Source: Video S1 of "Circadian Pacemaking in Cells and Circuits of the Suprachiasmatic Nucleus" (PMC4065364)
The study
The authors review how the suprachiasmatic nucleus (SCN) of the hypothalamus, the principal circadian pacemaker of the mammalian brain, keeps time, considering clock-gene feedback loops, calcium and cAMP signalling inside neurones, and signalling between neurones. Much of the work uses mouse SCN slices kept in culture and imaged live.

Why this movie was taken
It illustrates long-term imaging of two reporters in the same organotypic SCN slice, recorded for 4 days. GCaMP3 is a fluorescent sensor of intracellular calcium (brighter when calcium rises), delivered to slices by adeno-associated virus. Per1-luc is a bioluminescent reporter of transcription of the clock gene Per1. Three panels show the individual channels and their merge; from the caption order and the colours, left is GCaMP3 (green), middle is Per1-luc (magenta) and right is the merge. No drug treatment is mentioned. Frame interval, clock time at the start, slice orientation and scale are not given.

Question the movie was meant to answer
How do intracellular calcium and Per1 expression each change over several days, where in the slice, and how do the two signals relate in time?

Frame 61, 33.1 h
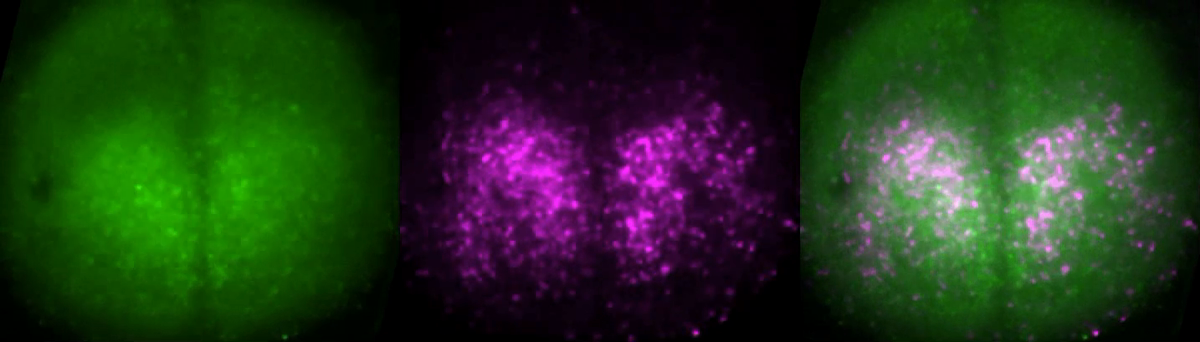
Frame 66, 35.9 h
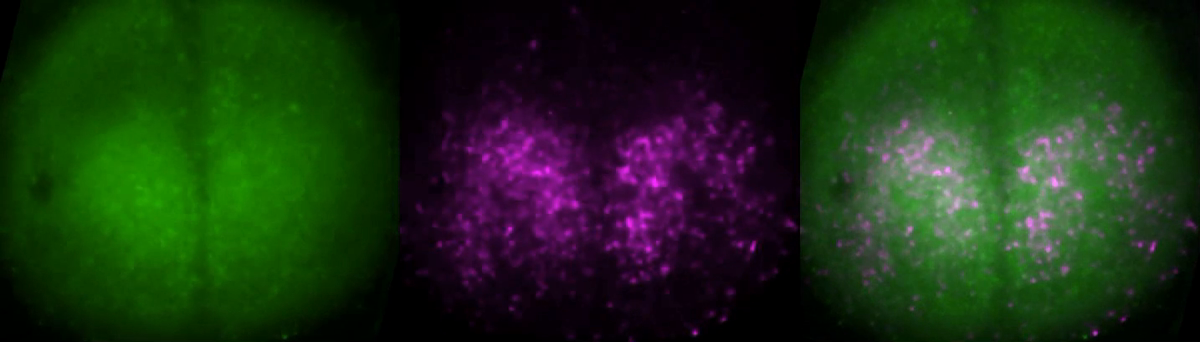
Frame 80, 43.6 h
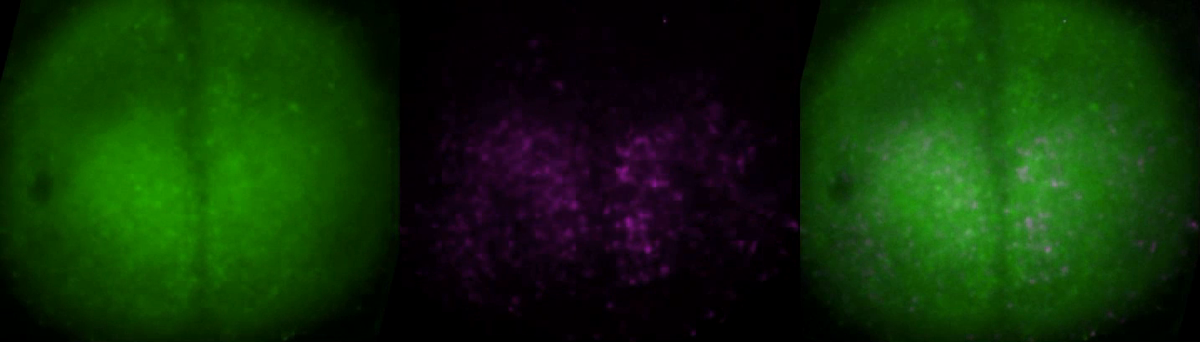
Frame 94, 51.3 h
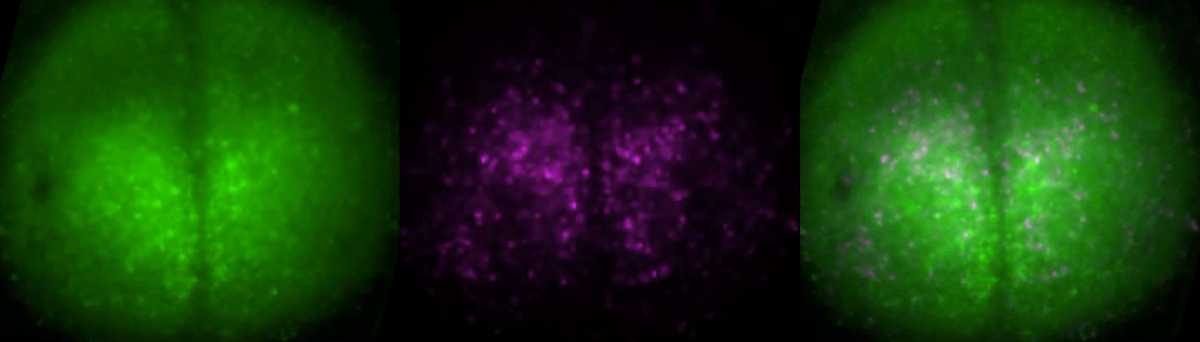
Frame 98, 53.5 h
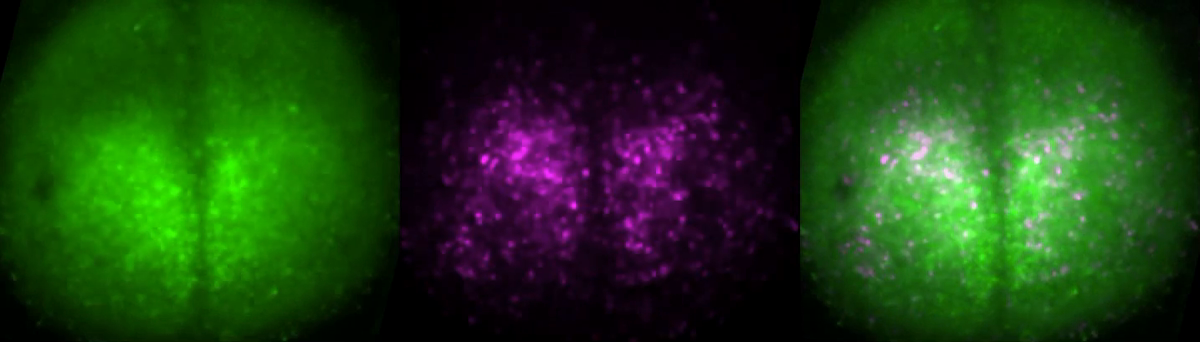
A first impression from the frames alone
A periventricular strip of calcium-reporting cells stands out when calcium in the nuclei is low, so it may be out of phase with the SCN. Seen in the frames: a narrow column of GCaMP3 cells beside the midline, beyond the early end of the nucleus, is easiest to see after nuclear calcium has fallen (about 35-44, 60-68 and 88-93 h) and less distinct at the calcium peaks. A similar strip is faintly visible at 10-16 h. Known: activity in the subparaventricular zone and other areas outside the SCN can be phase-shifted or opposite to the SCN in nocturnal rodents. Inference: these cells may be downstream target cells inhibited by SCN output, or a separate population with its own phase. The strip may simply gain contrast as the nearby nuclei dim, and its raw trace has not been measured.

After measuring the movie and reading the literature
Midline clock-border calcium starts rising hours early
In one mouse brain-clock slice, patches of tissue on both sides of the midline begin their daily calcium rise about four hours before the rest of the clock and pause before the shared peak, so the strip is early rather than shown to run opposite to the clock.

What could not be tested comes first. Cells in the strip are not resolved, the share of light scattered from the bright nuclei is unknown, and there is no marker, drug or second slice. Cause and cell identity are therefore open.

The first reader saw a GCaMP3 strip beside the midline that stands out when the SCN nuclei are dim, and wondered whether it runs opposite to them. The strip is real and its visibility does cycle: it is lowest near nuclear calcium peaks and highest at 20, 46 and 71 h, later than the reader's windows.

The antiphase reading is not supported. The strip's largest daily peak coincides with the nuclei (r=0.80), and none of 36 tiles in the medial zone correlates negatively with them. Background-subtracted spots sometimes looked antiphase (4 of 9), but random positions did too. Subtracting the lateral neighbour makes a clean antiphase wave only because that neighbour swings more.

Contrast alone is not enough either. The raw trace starts rising early and makes a shoulder about 9 h before the peak in all three complete cycles, 2.6-3.6 grey levels high against frame noise of about 0.3, in the strip and in its left-hand mirror. A lateral box of similar brightness shows 0.2-1.2. The 25% onset is 9.3-9.6 h before the peak, against about 5.4 h in the nuclei.

The counts limit this. By a strict ratio test the shoulder is present in 3/3 cycles in 13 of 36 medial tiles, 3 of 12 on the right, and in 8 of 325 elsewhere, five of these in dim tissue above. Tiles picked from cycle 1 alone repeated in both later cycles in 21 of 53, against 2 of 308 others. I first read the shoulder as a second peak; that failed, since no tile fell after it in all three cycles (0 of 36). It is an early rise with a pause. Its weight after glow removal depends on the assumed coefficient.

In the same boxes Per1 is near its minimum during the shoulder and peaks only about 3 h early, though glow may affect this too.

The review's six figures and the passages read do not show it. Its parent study says the calcium wave begins dorsomedially beside the third ventricle, which may already cover the early onset. A 2017 study found a minority of dorsomedial cells with calcium antiphase to or lagging PER2. Another reports a delayed area at the ventricular border. I therefore rate this a new case of a known kind; what is left as new is the size and paused shape of the early rise in one slice.

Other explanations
(1) Pure contrast gain, strip static or weakly in phase: about 12% as the full account. For: the strip swings less than the lateral box (amplitude 4.8 against 8.1). Against: it does not predict the raw shoulder.
(2) Antiphase downstream cells inhibited by the SCN (first reader): about 8%. For: 4 of 9 strip spots looked antiphase after background subtraction. Against: so did 26% of bright random positions there and 59% of locally dark positions in the nuclei, so the test is unreliable; 0/36 tiles and 0/300 positions are raw-negative. Strip-minus-lateral is antiphase (r=-0.89) only because the lateral box swings more. Needed and not possible: cell-resolved traces, GABA-A block.
(3) Focus, lamp, drift or display artefact: about 5%. For: tiles at the dim top and the left edge also pass. Against: bilateral, repeated, and absent laterally at similar brightness.

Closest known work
Nearest: PMC5562299 (opened by passages). GCaMP3 + PER2::LUC SCN slices; a minority of dorsomedial cells in some slices have calcium antiphase to or lagging PER2, stable over days, PER2 phase unchanged; not seen in rostral (1) or caudal (3) slices. Antiphase to PER2 would be near CT0 (inference), close to this shoulder. Differs: PER2 not Per1-luc; peak phases of cell-like regions, not an early shoulder in a mixed signal.
PMC3666084 (opened by passages): same lab and reporter; the calcium wave begins dorsomedially beside the third ventricle. This may already cover the early onset; the passages give no lead time or shoulder.
PMC5290527 (opened by passages): calcium and PER2 phase-DELAYED in a narrow area at the dorsal to medial border of the third ventricle; same place, opposite sign.
PMC7528611 (opened by passages): SPZ/PVN cells inhibited by the SCN fire at night or early day; possible identity, but electrical recording.
PMC10765503 (opened by passages): dorsal calcium leads by only about 1.2 h.
Left as new: the measured size of the lead (about 4 h in 25% onset) and the paused shoulder on both sides in this one slice.

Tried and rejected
My first reading, two humps per day, was withdrawn: 0 of 36 V tiles fall after the shoulder in all cycles, and the strip and left-mirror boxes show a plateau. A slightly larger left box (stripL) rises without pause. Strip-minus-lateral antiphase (r=-0.89) was rejected, since subtracting the region above, the left mirror or the midline gives an in-phase difference. Single-spot annulus subtraction was rejected after random positions gave the same result; synthetic static spots at four positions did not alter the fit. The one-cosine phase map misses the shoulder. Left-right residual correlation of 0.86 is not used as evidence, because regressing out the nuclear trace creates shared structure (lateral and control boxes also show residual peaks). Glow unmixing depends on the coefficient. Drift, duplicates, saturation and the merge panel were checked.

